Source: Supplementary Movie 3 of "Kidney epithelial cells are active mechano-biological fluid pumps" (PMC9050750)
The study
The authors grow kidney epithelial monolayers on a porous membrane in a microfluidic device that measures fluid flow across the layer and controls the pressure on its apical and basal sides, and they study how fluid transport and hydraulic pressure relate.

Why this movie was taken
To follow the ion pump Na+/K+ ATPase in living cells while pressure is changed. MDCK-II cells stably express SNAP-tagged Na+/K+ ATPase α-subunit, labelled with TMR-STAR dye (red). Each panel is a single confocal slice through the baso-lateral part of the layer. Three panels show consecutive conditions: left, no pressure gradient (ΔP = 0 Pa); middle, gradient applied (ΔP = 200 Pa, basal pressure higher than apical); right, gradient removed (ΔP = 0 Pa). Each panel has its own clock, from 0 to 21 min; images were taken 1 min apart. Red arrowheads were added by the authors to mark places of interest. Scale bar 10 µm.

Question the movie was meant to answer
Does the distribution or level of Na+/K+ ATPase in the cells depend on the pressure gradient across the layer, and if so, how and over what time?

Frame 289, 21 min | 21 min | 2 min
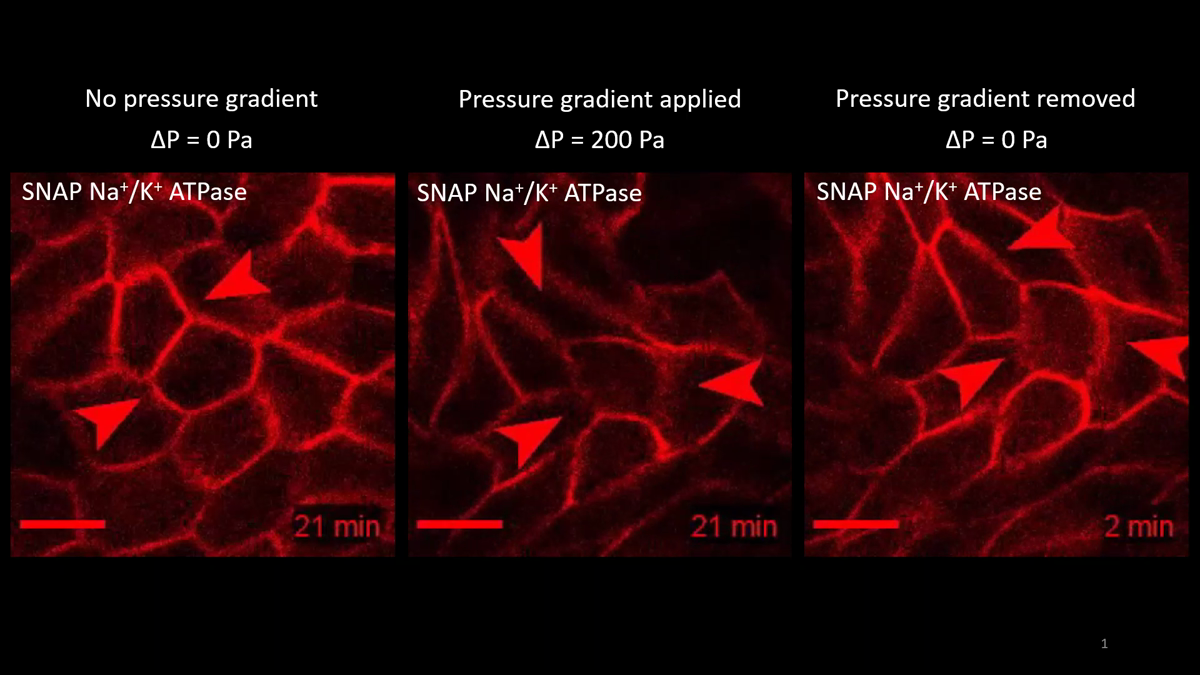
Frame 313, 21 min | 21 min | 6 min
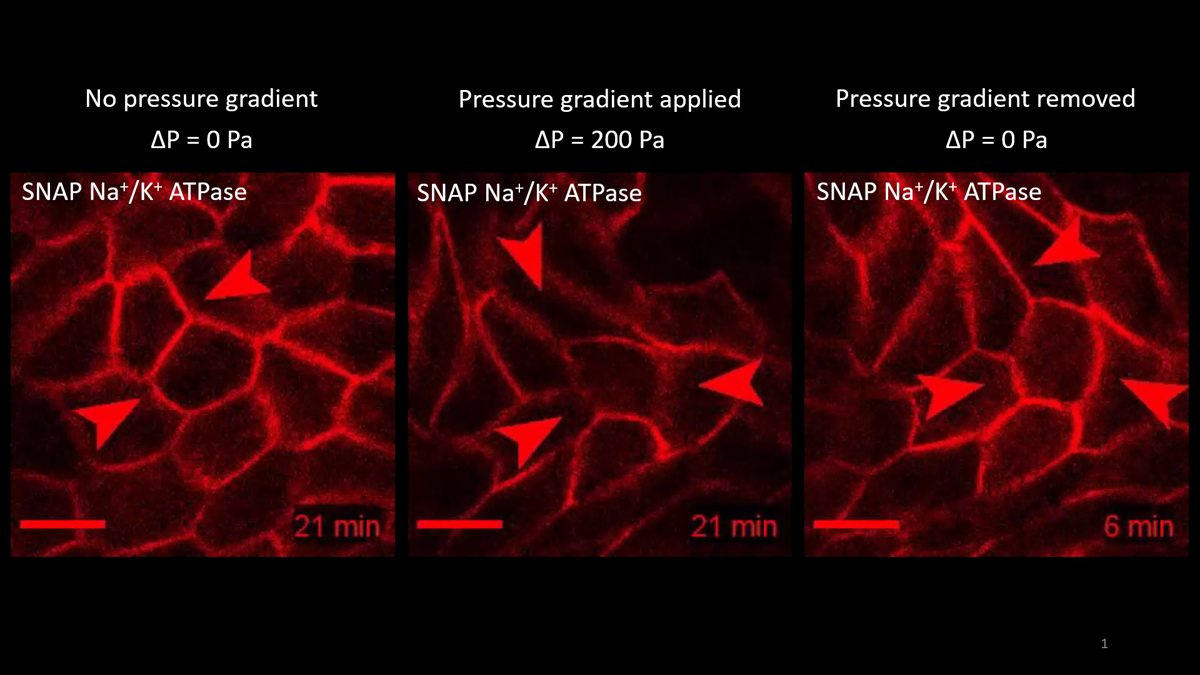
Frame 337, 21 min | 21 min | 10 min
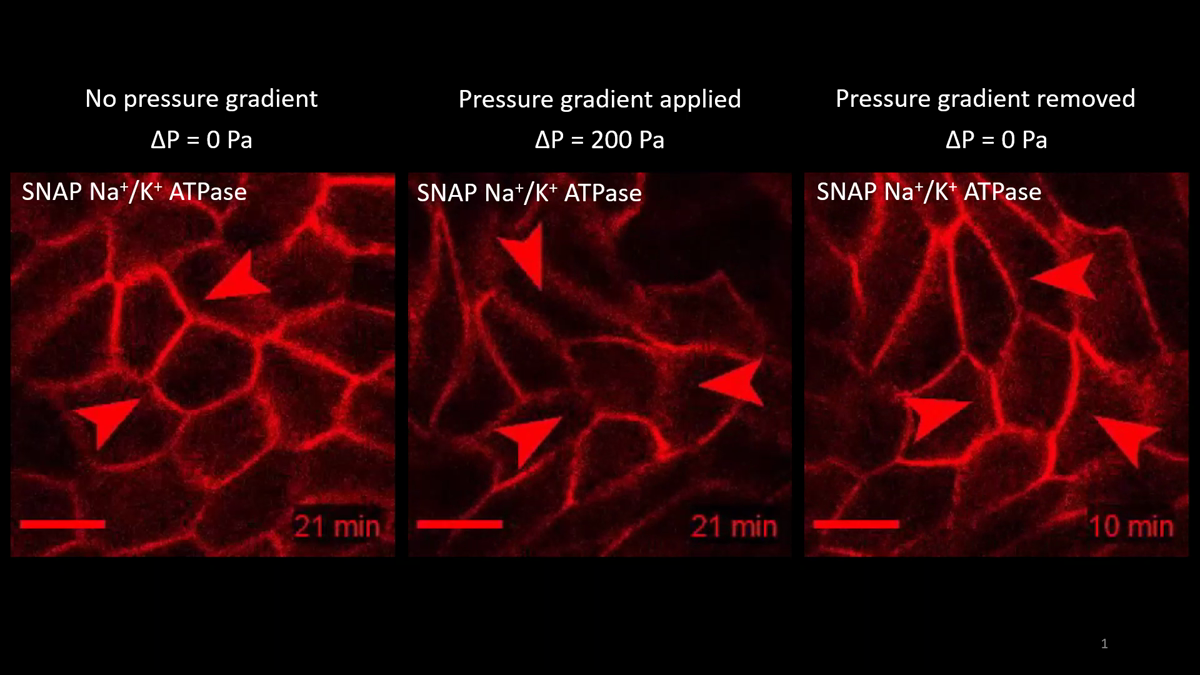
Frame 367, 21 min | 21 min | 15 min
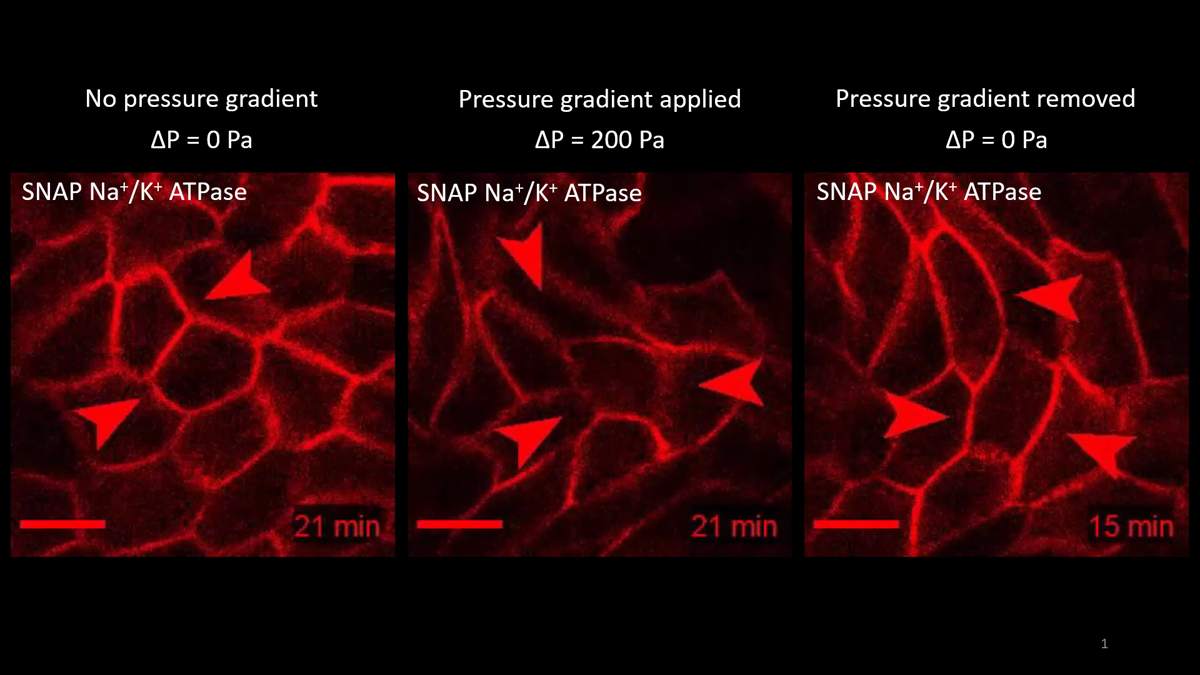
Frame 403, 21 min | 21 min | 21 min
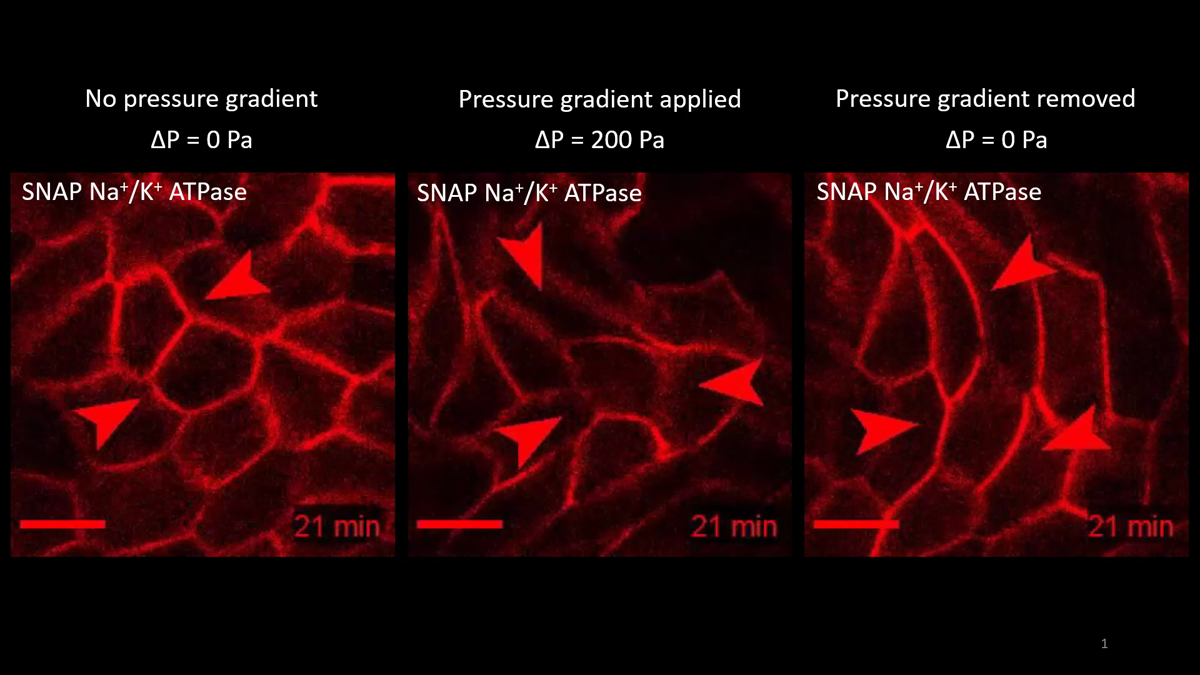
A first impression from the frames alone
The oval cell's two sides take turns being sharp and diffuse after release, as if the cell rocks. Frames: at 0 min the left border is sharp and the upper right border is a diffuse strip. By about 4-6 min the upper right is a thin line and the left is grainy. At 9-10 min the left is sharp again and the upper right is thin and patchy. Both are strong around 13-15 min. From about 17 min the left broadens while the upper right stays sharp. The earlier notes treated these as separate transients; together they look like roughly antiphase alternation over about 10 min. Inference: the cell body may lean alternately to each side, perhaps from pulsed actomyosin or neighbours crawling beneath it, so one wall stands upright as the other slants. Alternating pump delivery to opposite walls is the less simple option. If it is rocking, endpoint comparisons of single contacts can report a false loss or recovery. Only about one and a half alternations are seen, in one cell, so periodicity is not established.

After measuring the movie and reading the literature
One wall recovers while its opposite wall fluctuates
After pressure is released, one side of a single kidney cell sharpens once and stays sharp, while the opposite side blurs, sharpens and slowly blurs again, so the two sides swap over once but there is no evidence that the cell rocks.

The decisive tests cannot be run: there are no full-height stacks, no second membrane label and no other movie with this label. Of the tests that could be run, those needed for rocking came out against it, and so did a test of my own first preference, wall tilting.

What is seen is two walls of one oval MDCK cell over 22 minutes. The left wall is sharp at 0 min (peak 158), blurred at 5 (74), sharp at 11 (162), and slowly broader to 20 min (98). The upper-right wall rises once, from 72 to 152 in 7 min, and then stays near 147 with one shallow dip to 122. The exchange at 0-5 min is real. The later 'alternation' is mostly the left wall changing alone. Peaks are negatively correlated (-0.52 by hand, -0.66 automatically), but phase randomisation gives p = 0.10 and widths do not alternate over the series.

If cells rocked, opposite walls should oppose each other elsewhere. In 90 opposite pairs over three conditions the median correlation is about zero, and the same cell shows no consistent opposition before or under pressure. Large single-wall changes are common: 25 of 37 contacts vary by at least a quarter even without pressure. The simplest reading is that the right wall is recovering from pressure, as the paper's average in Fig. 3d shows, while the left wall fluctuates as other walls do.

I had favoured a local rearrangement at the left neighbour. One wall of that neighbour does follow the left wall (+0.83), but it was picked from 32; the adjacent contact 4-9 does not follow (-0.05), and another reaches only +0.44 (p = 0.29). I now give this about 15%.

I had also read the sharpening as slanted walls standing up, with pump signal conserved, as in the 'slouching' and 'upright' membranes of PMC5357043. Only 1 of 78 contacts with large peak changes kept its integral within 10%: the right wall itself. The left wall's late decline is conserved or lost depending on the window, and its early dip loses signal in all 12 settings. Slant remains a possibility for one wall, at about 15%, and pump loss, height change or slight focus change is not excluded.

The paper's average is not challenged: integrated signal also falls across the field under pressure (417 to 322). The finding is ordinary variation at one cell, worth little beyond the advice to measure many walls with stacks.

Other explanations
Whole-cell rocking, about 10%. For: one early exchange; correlation -0.52 to -0.66. Against: p = 0.10; no width antiphase over the series; 0 of 3 conditions show opposite-pair anticorrelation (90 pairs); this cell's opposite walls give detrended +0.37 before pressure and -0.38 (raw +0.59) under pressure. A parallelogram lean would slant both walls together.
Local rearrangement at the left neighbour, about 15% (my earlier preferred reading, now lowered). For: L follows the left neighbour's far wall at r +0.83 (p = 0.005 uncorrected; it was picked from 32 contacts); blur lies near the upper-left junction at 6-8 min. Against: adjacent contact 4-9 r = -0.05; 12-17 r +0.44, p = 0.29; unrelated contacts reach -0.70 and +0.60; the far wall's own dip is small (94 to 82).
Alternating pump delivery, about 5%. For: integrals at +/-12 px anticorrelate (detrended -0.55, p = 0.028), and peak follows integral (r 0.78 L, 0.84 R). Against: no repeated alternation; the integral depends on window.
Focus, drift or display, about 10%. Field sharpness is steady (10.4-11.3) while the walls change twofold oppositely, but the field travels about 42 px down and 47 px left, and a small focus shift acting on differently slanted walls is not excluded.

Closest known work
PMC9050750 (opened): same movie, same peak readout; reports average loss and recovery. Left over: a one-cell description of opposite walls.
PMC5357043 (opened): nearest for the wall-slant idea; review proposing that 'slouching' lateral membranes become 'upright'. It concerns wound closure, not pressure; slant is not demonstrated here.
PMC10173786 (opened): dynamic lamellipodia-like folds at MDCK junctions, a smaller scale.
PMC4696811 (opened): basal-to-apical pressure stratifies MDCK I layers over days; no pump imaging of single walls.
PMC6063940, PMC8570695 (abstracts only): apico-basal neighbour changes in other epithelia.

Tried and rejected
Earlier claim that peak can change by a third at constant integral: tested and largely withdrawn. Across contacts, peak and integral move together (median r 0.90, 0.95, 0.94), and 1 of 78 contacts with at least 25% peak change kept its integral within 10% (0 of 25, 0 of 30, 1 of 23; +/-10 px band). For L, 12 to 20 min, the integral ratio ranges 0.51-1.15 by window and background; +/-16 px with local background gives 0.84, and a check gives 3311 to 2724 (-18%). For R, 2 to 7 min, it is 0.88-1.06 for windows of 12 px or more or fixed background, but 1.20-1.69 for narrower local-background windows. L's early dip (0 to 5 min) loses signal in all 12 settings (0.36-0.97).
Idea that this measurement problem explains the paper's pressure loss: rejected; field integral falls 417 (1 min) to 322 (21 min) with centre 77 to 61.
Periodicity: rejected; one L cycle, none in R.
Common focus or brightness swing: not seen. Drift direction: L also falls during steady leftward motion.
The automatic pair test recovers the visible target pair (-0.66), so its null for other pairs is informative; edge contacts are poorly tracked.

